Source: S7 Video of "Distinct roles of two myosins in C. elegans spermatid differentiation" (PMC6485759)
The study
The authors dissect spermatocytes from male worms, culture them on a slide and film them live, to test what two actin-based motors, myosin II (heavy chain NMY-2) and myosin VI (SPE-15), do as spermatocytes divide and form spermatids and a residual body (the part that receives unwanted cell contents).

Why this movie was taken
It looks at cells lacking both motors. Two connected secondary spermatocytes come from spe-15(hc75) nmy-2(ne3409); him-5(e1490) males; hc75 is a premature stop, and ne3409 is temperature-sensitive, its protein nonfunctional at 25°C, the filming temperature. him-5 is the control background, used because it gives many males. Red is DRAQ5, a DNA dye that marks chromosomes. Three panels show the same field: left, DRAQ5; middle, transmitted light (apparently DIC); right, the two overlaid. Spinning-disk confocal, one image every 20 s for 35 min (clock printed in the frames). Scale bar 5 µm.

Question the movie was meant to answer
When both motors are missing, what happens to the chromosomes and to the shape of the cells over time?

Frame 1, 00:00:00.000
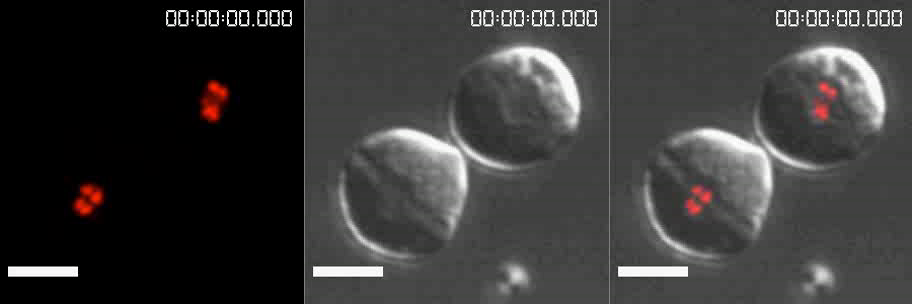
These are two secondary spermatocytes, sister products of meiosis I that the authors describe as still connected. Each normally goes through meiosis II, pulling sister chromatids apart on a spindle. Spermatids then bud from a central residual body: chromatin, mitochondria and sperm-specific organelles go to the spermatids, while actin, tubulin, ribosomes and other unneeded material stay behind. In cells generally, myosin II contracts actin at the cortex, including in furrows, and myosin VI walks toward actin pointed ends. With both lost, the movie asks whether the microtubule-based work of segregating chromosomes continues, and whether the cell can still furrow, bud and sort its contents.

At time zero both cells are probably in metaphase II, with one group of condensed chromosomes about 2–3 µm across well inside each cell. In the upper cell DRAQ5 marks two lumps about 1.5 µm apart, still joined by fainter chromatin. The lower group resolves into about four lumps around a small gap, so a tilted plate or very early anaphase are both possible. A smooth band crossing the lower cell through the chromosomes may be the organelle-poor spindle region, with granular cytoplasm beside it. Both cells are nearly round, about 9 µm wide, with no furrow or bud. The lower cell bulges to a blunt corner where they meet, consistent with a cytoplasmic connection, though the frame does not resolve a bridge.

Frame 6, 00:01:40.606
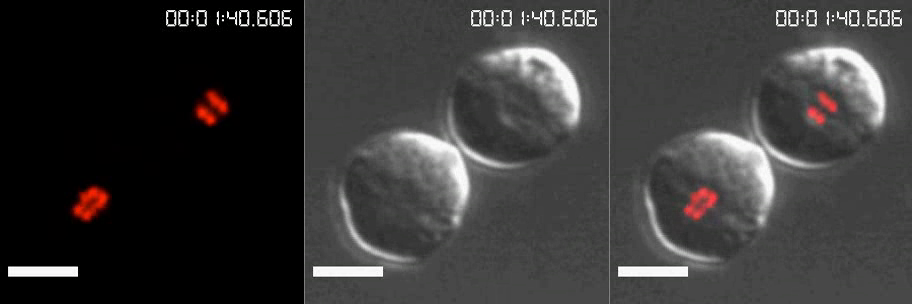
Both cells are probably still in metaphase II, with the spindle aligning and turning the chromosomes but not yet parting sister chromatids. In the upper cell DRAQ5 now resolves two short parallel bars with a dark gap. Their centres have come closer, from about 1.5 to 1.2 µm, while the pair has turned by roughly 25°, the reverse of poleward travel and what a metaphase array would show as it rotates into side view. The lower cell's chromosomes change from four lumps to a hollow, elongated array, either two plates still joined at their ends or a metaphase ring seen obliquely. The long axis of this array swings back and forth by tens of degrees between frames, and the smooth band around it fades, so the spindle may be rocking or tilting.

This restlessness occurs without either motor, so microtubules pulling on the spindle poles or chromosomes could drive it, though the movie does not label them.

Both cells stay nearly round. A slight flattening on the lower cell's outer side is too small to call a furrow, and before the chromosomes separate none would be expected, so this says nothing yet about missing myosin.

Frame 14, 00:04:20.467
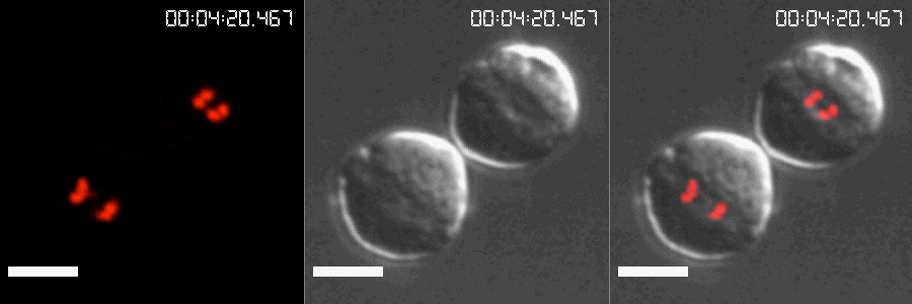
Both cells now pull sister chromatids apart, so the start of anaphase II does not require NMY-2 or SPE-15. In the lower cell, DRAQ5 shows a closed four-lobed array until about 03:20. By 04:00 it has opened into two facing V-shaped sets about 1.8 µm apart, and 20 s later they are about 2.4 µm apart. This opening of roughly 1.8 µm/min is close to the 2.2 µm/min of early anaphase II in normal spermatocytes inside males [PMC7101234], which fits release of sister cohesion followed by microtubule-driven movement. The upper cell follows perhaps 20–40 s behind, its sets only just parting at about 1.5 µm, and roughly at right angles to the gap between its earlier metaphase bars. Such near-synchrony would fit shared cytoplasm, though sisters on the same schedule could also explain it.

As the chromosomes part, a small bright knob with a dark dent beside it appears on the lower cell's outer shoulder, from about 03:40. It lies toward a spindle end, not the equator, and carries no DRAQ5 signal. In the authors' movies of cells lacking only NMY-2, similar small projections stud the cortex before spermatids bud, so this may be local cortical activity of the same kind.

Neither cell has furrowed or clearly elongated, but with chromosomes still moving it is too early to call cytokinesis failed.

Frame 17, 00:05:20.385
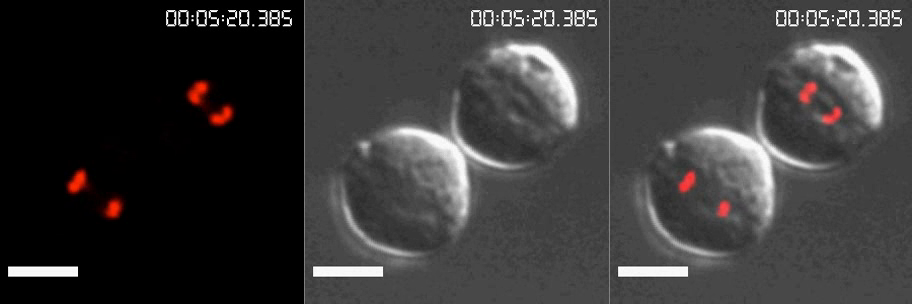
Both cells carry on through anaphase II without either motor, so chromosome movement can continue for at least a minute or so, not just start, without NMY-2 and SPE-15, probably driven by spindle microtubules. In the lower cell the DRAQ5-marked sets move from about 2.4 to 3.2 µm apart, slowing from the initial jump to roughly 0.8 µm/min. The upper cell's sets part from about 1.5 to 2.4 µm, a separation the lower cell reached a minute earlier: it started later and also moves more slowly from its start. A smooth, lens-shaped area between its sets is probably the spindle region they leave behind.

The lower cell's V-shaped sets become compact rods, either because the chromosomes are gathering at the poles or because the sets are turning in the focal plane. Faint DRAQ5 signal lies between the sets in both cells, possibly trailing chromatid arms or out-of-focus chromatin; it is too weak to call a bridge.

Both spindles lie roughly across the line joining the cells. The knob on the lower cell's outer shoulder grows brighter and better outlined near one spindle end, still without chromatin. Neither cell has furrowed or visibly elongated along its spindle.

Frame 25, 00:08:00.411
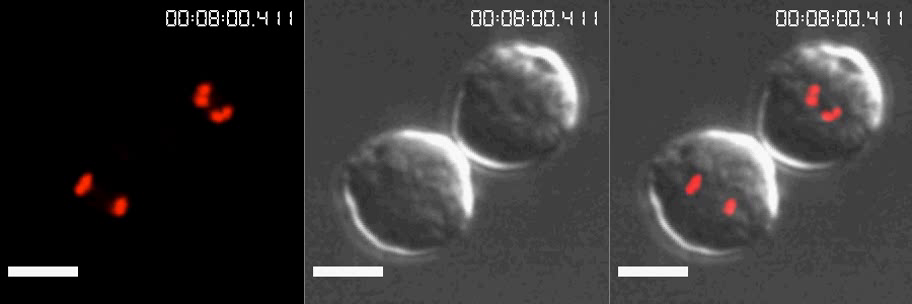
Chromosome separation stops early in both cells and in the upper one already reverses, which looks like a failure of spindle elongation. The lower cell's DRAQ5-marked sets peak at about 3.3 µm around 05:40, then stay about 3.0–3.2 µm apart as compact rods. The upper cell's sets peak at only about 2.5 µm near 06:00, then close steadily to about 1.9 µm as they swing into a V. In normal spermatocytes inside males, the sets keep parting for 8–9 minutes and end about 8 µm apart, mostly by pole-to-pole elongation [PMC7101234]. In the authors' cultured cells lacking only NMY-2 they reach about 6 µm. These cells achieve less than half the normal distance.

The upper cell's spindle may be relaxing or bending so that its sets drift back. Tilting out of the focal plane is a less likely explanation, because both sets stay similarly bright and sharp. The smooth area between them also fades.

Neither cell has a furrow at its spindle equator, a more meaningful absence now that separation has stopped, and one expected without NMY-2, which normally drives that incomplete cleavage [PMC8021524]. The lower cell's shoulder knob fades after about 07:20 while its edge becomes slightly wavy on the outer side and more angular opposite. These irregularities lie nearer the spindle ends than its equator, so they probably reflect local cortical deformation rather than cytokinesis.

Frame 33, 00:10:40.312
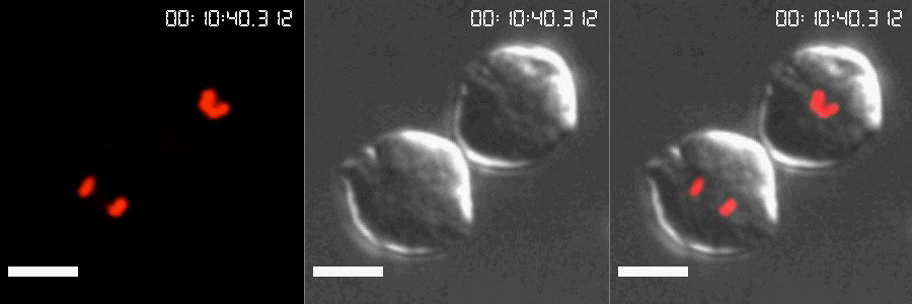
The upper cell is probably losing the chromosome separation it had gained, with no furrow to keep its two sets apart. Its DRAQ5-marked sets first touch at one end by about 09:20, then the V closes gradually into a compact heart shape. The lower cell's sets also draw slightly closer, from about 3.0 to 2.6 µm, as one rod rotates but stays distinct. Closing in both cells, with the lower cell's two sets staying equally sharp and similarly bright, makes spindle relaxation or collapse more plausible than tilt, but fusion of the upper sets is not established.

The lower cell's cortex becomes active again on its outer side. The shoulder that carried a knob during anaphase is low and blurred around 08:00–09:00, then from about 09:40 several small projections and notches stand out there and persist. They lie near a spindle end, so they are not an equatorial furrow. They could be actin-driven protrusion, membrane folding at a slack cortex or an abortive bud; none holds chromatin. The upper cell's edge develops finer folds. Neither cell is dividing.

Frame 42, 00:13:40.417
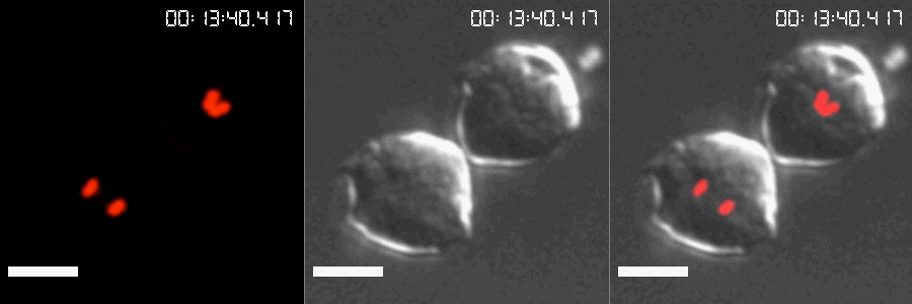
Both cells have probably exited the chromosome-moving phase without dividing: their DNA stays condensed in the centre, and nothing is carrying it toward the edge for packaging into spermatids. In the lower cell the two DRAQ5-marked sets drift slowly from about 2.6 to 2.3 µm apart, extending the earlier decline. This fits a spindle that is relaxing or shortening; tilt could look the same, but both sets stay equally bright and sharp. The upper cell's heart-shaped chromatin barely changes, so its closing has largely halted.

The cortex keeps remodelling while the chromosomes idle. The lower cell becomes more angular, with a flatter underside and sharper corners, while its earlier outer projections soften, which argues against their being a growing bud. In the upper cell a small knob without DRAQ5 now marks the far end of the edge that runs to the contact, near one end of the former spindle axis, so both cells form small cortical projections there. A smooth pocket under its cortex, away from the chromatin, becomes better outlined; it could be a membrane infolding, a vacuole or local clearing of organelles. None of these is an equatorial furrow. The small particle moving outside the upper cell lacks DRAQ5 and drifts freely, so it is not a spermatid bud.

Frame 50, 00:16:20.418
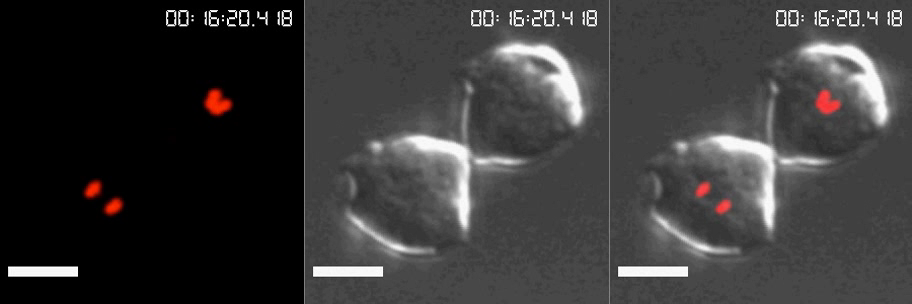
The lower cell is still losing the separation its spindle achieved, about 12 minutes after anaphase began. Its two DRAQ5-marked sets approach gradually from about 2.3 to 1.9 µm, slightly faster than before but still far slower than anaphase. This continued one-way closing fits a weakening or shortening spindle with no furrow or bud to hold the sets apart, although slow tilting remains possible. The upper cell's heart-shaped chromatin hardly changes, so the lower cell may be following it toward a single central mass.

The cortex is not inert without NMY-2 and SPE-15. Both cells straighten the edges beside their junction and draw them into sharper corners there, perhaps through tension on a persistent connection, adhesion to the glass or another actin-based force. A small knob becomes clearer on the lower cell's outer shoulder; it contains no DRAQ5 signal, so it is not a chromatin-bearing spermatid bud. The upper cell's subcortical pocket persists, making a fleeting fold unlikely. Neither cell furrows at its equator.

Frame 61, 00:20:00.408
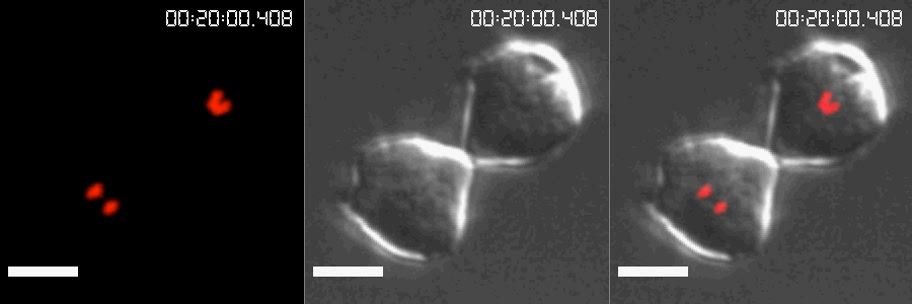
The lower cell keeps losing its chromosome separation, but more slowly, as if its spindle's remaining resistance or the crowded cytoplasm is now limiting the approach. Its two DRAQ5-marked sets close from about 1.9 to 1.6 µm, roughly half the previous rate, and turn slightly while staying compact and distinct. Spindle relaxation remains the likelier reading, though tilt is not excluded. The upper cell's chromatin stays a single notched mass, so its sets have neither re-separated nor visibly merged further.

The lower cell's small shoulder knob fades by 20:00, which fits a transient fold or protrusion better than a developing bud. The corner between the cells briefly kinks around 17:00–18:00, then straightens again, consistent with an attachment under fluctuating tension; the source of that force is unknown. The upper cell's subcortical pocket persists. Neither cell furrows, and the chromatin remains central, with no chromatin-bearing bud and no residual body taking shape some 16 minutes after anaphase began.

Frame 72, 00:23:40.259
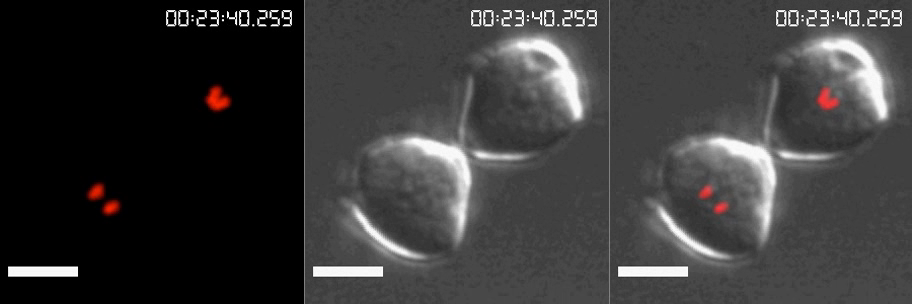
The lower cell's chromosomes have nearly stopped drifting together. Its two DRAQ5-marked sets stay about 1.6 µm apart, close to measurement error, and remain compact and distinct. The earlier slowing has become a near-plateau, which fits a relaxed spindle, or remnants of one, still holding the sets apart, or simply no force left acting on them. It weakens my suggestion that this cell would follow the upper one into a single mass. The upper cell's chromatin keeps its notch, so its two sets may still be only touching.

The cortex is now relaxing near the junction. From about 21:20 the lower cell's sharp corner rounds off, and by 23:40 its side edge bows outward and its outer shoulder is smoother. The upper cell's lower edge also curves slightly, but it still tapers to the contact point, so tension has probably eased while attachment persists. Its subcortical pocket remains. This rounding is the opposite of budding, and neither cell furrows or moves chromatin outward.

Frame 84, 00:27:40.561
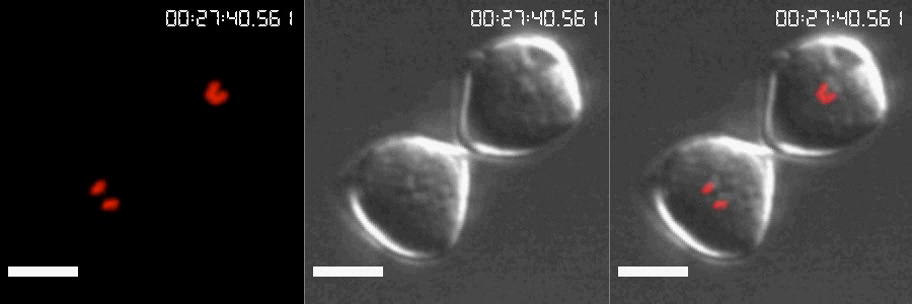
The chromosomes have settled while the cortex around the junction keeps changing shape. The lower cell's two DRAQ5-marked sets stay about 1.5–1.6 µm apart and turn only slightly, so the plateau now spans about eight minutes. This fits remaining spindle structure or viscous cytoplasm holding sets that no longer experience much pull. The upper cell's chromatin persists as a notched, C-shaped mass with a clearer gap between its arms. It is not rounding into one mass, which weakens the case for fusion, but the dye is fading out of the saturated display range, and that alone could expose the gap. A small rounded, unstained body also becomes visible beside the chromatin in each cell, perhaps an organelle or vesicle; its identity is unknown.

By about 25:40 the upper cell's taper at the contact has become a broad, rounded corner, while the lower cell's edge straightens and its corner sharpens again. My inference that tension was easing generally was therefore too broad: the cells probably redistribute force across a contact that persists, although no cytoplasmic bridge is resolved. The lower cell's outer rim smooths further. With neither motor working, there is still no furrow or chromatin-bearing bud.

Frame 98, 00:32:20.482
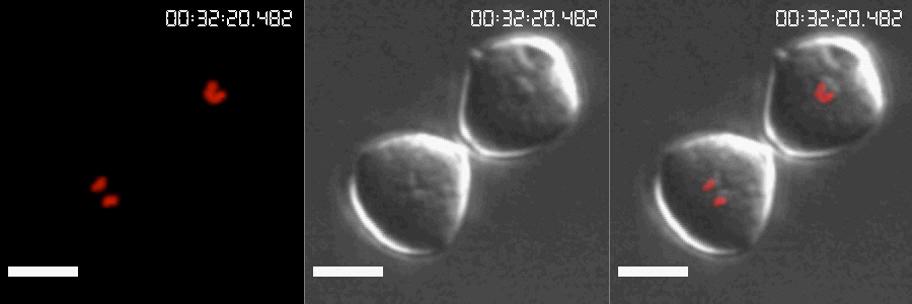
Both cells have reached a stable end state with chromosome separation cut short and without the division or budding that should follow. The lower cell's two DRAQ5-marked sets stay about 1.4–1.5 µm apart, less than half the 3.3 µm they had reached, and their small displacement follows a shift of the whole cell. The plateau now spans roughly 12 minutes, so little net force seems to act on them, whether spindle remnants or just viscous cytoplasm hold them in place. The upper cell's chromatin keeps its notch, so it is still not rounding into one mass.

Compact chromatin does not by itself mean arrest in meiosis, because normal C. elegans spermatids also keep their DNA highly condensed. The chromatin's central position is more telling.

The cortex quietens too. The lower cell's outer shoulder becomes smoother, with the last irregularities fading, while its corner at the contact and the upper cell's subcortical pocket persist. About 28 minutes after anaphase began, no furrow, chromatin-bearing bud or distinct residual body is visible. In one of the authors' movies of cells lacking only NMY-2, buds stand out within about 7 minutes of anaphase II, so failure is far more likely here than slow division.

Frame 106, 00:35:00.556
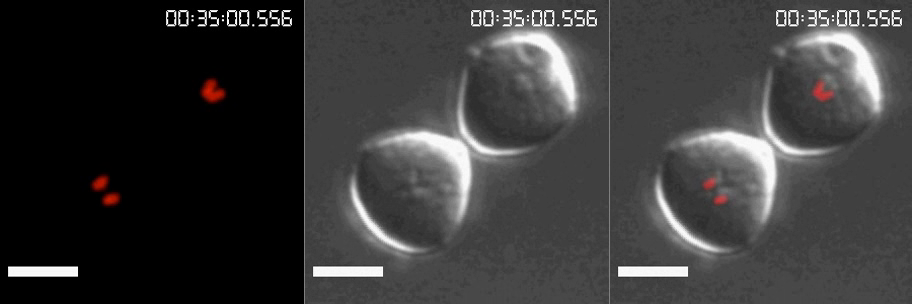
The system barely changes in the last minutes: both cells hold their chromosomes near the centre and remain undivided. The lower cell's DRAQ5-marked sets stay about 1.4 µm apart, extending the plateau to roughly 15 minutes. The upper cell keeps its C-shaped chromatin, with the small rounded, unstained body still beside the notch. That body could be an organelle or vesicle partly separating the arms, but its identity is unknown. The upper cell's corner at the contact rounds slightly, so the cortex is still a little deformable.

Without NMY-2 and SPE-15, these cells started anaphase II but failed to finish it: the sets later drew closer in the lower cell and became apparently joined in the upper. No furrow, chromatin-bearing bud or distinct residual body formed. Probably the spindle could begin moving chromosomes, but it did not elongate fully and no actomyosin constriction followed to partition them. In the authors' movies, cells lacking only NMY-2 still separate chromosomes widely and bud, and cells lacking only SPE-15 still elongate and furrow. The two motors may therefore cover partly for each other, although one pair of cells cannot rule out damage from culture, dye or light.

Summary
Two sister secondary spermatocytes, apparently in metaphase II at 00:00, start anaphase without functional NMY-2 or SPE-15, probably using spindle microtubules. The lower cell's DRAQ5-marked chromosome sets part abruptly by about 04:00, at a near-normal initial speed, and peak at 3.3 µm apart around 05:40. The upper cell starts perhaps 20–40 s later, moves more slowly and peaks near 2.5 µm at about 06:00. Both stop far short of the roughly 8 µm reached in normal males over 8–9 minutes [PMC7101234], and then reverse. The upper cell's sets touch at one end by about 09:20 and become a notched mass, while the lower cell's sets close slowly to about 1.6 µm by 20:00 and then nearly stop, ending at about 1.4 µm.

Normally, furrowing and budding would partition the chromatin into spermatids and leave a residual body. Here the cortex forms small projections near the spindle ends, the first at about 03:40 as anaphase begins and others until about 20:00, and it sharpens near the contact, but it never furrows. At 35:00 both cells are undivided with near-central chromatin. The spindle began its work but did not finish it, and nothing partitioned its products.

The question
Without both motors, the chromosomes begin to separate in anaphase II, stop early, partly draw back together and stay near the cell centre. The cells remain undivided: their edges become angular, then smoother, without a visible furrow, chromatin-bearing bud or distinct residual body. The movie answers what happens clearly for gross shape and for the aborted segregation, in this one pair. It answers only partly for chromosome fate, because it cannot show whether the upper sets fused; tilt is unlikely to explain the closing in the lower cell, whose sets stay equally bright and sharp, but is not excluded. The key frames are 00:00, 05:20, 13:40, 23:40 and 35:00. By comparison, the authors' cells lacking only NMY-2 separate chromosomes to about 6 µm and bud, and cells lacking only SPE-15 elongate and furrow, which suggests that the motors partly cover for each other. Many pairs under identical culture, dye and light would be needed to establish that.

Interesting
1. Chromosome separation aborts and the sets come back together. Spindle elongation may fail in a cell that cannot lengthen, furrow or bud, and the spindle may then relax. The short distance and the return are clear in projection; the cause is uncertain. Z-stacks with labelled tubulin and centrosomes, with single mutants alongside, would separate failed elongation and shortening from tilt.

2. The sister cells differ: the upper starts slightly later, moves more slowly, separates less and closes further. Spindle orientation or unequal spindle strength could explain this. I am confident of the measured difference, not its cause. Three-dimensional tracking in many pairs, including controls, would show whether it is typical, and a photoactivated cytoplasmic marker would test whether the cells still share cytoplasm.

3. The cortex keeps deforming without either motor, with a recurring small knob near a spindle end in the lower cell, a later one in the upper cell, and sharp corners beside the contact. Similar projections precede budding in cells lacking only NMY-2, so these may be abortive bud sites; actin assembly, other motors, adhesion or osmotic change could also drive them. The deformation is clear; active force is a guess. Live actin imaging, acute actin inhibition and altered substrate or osmolarity would distinguish these.

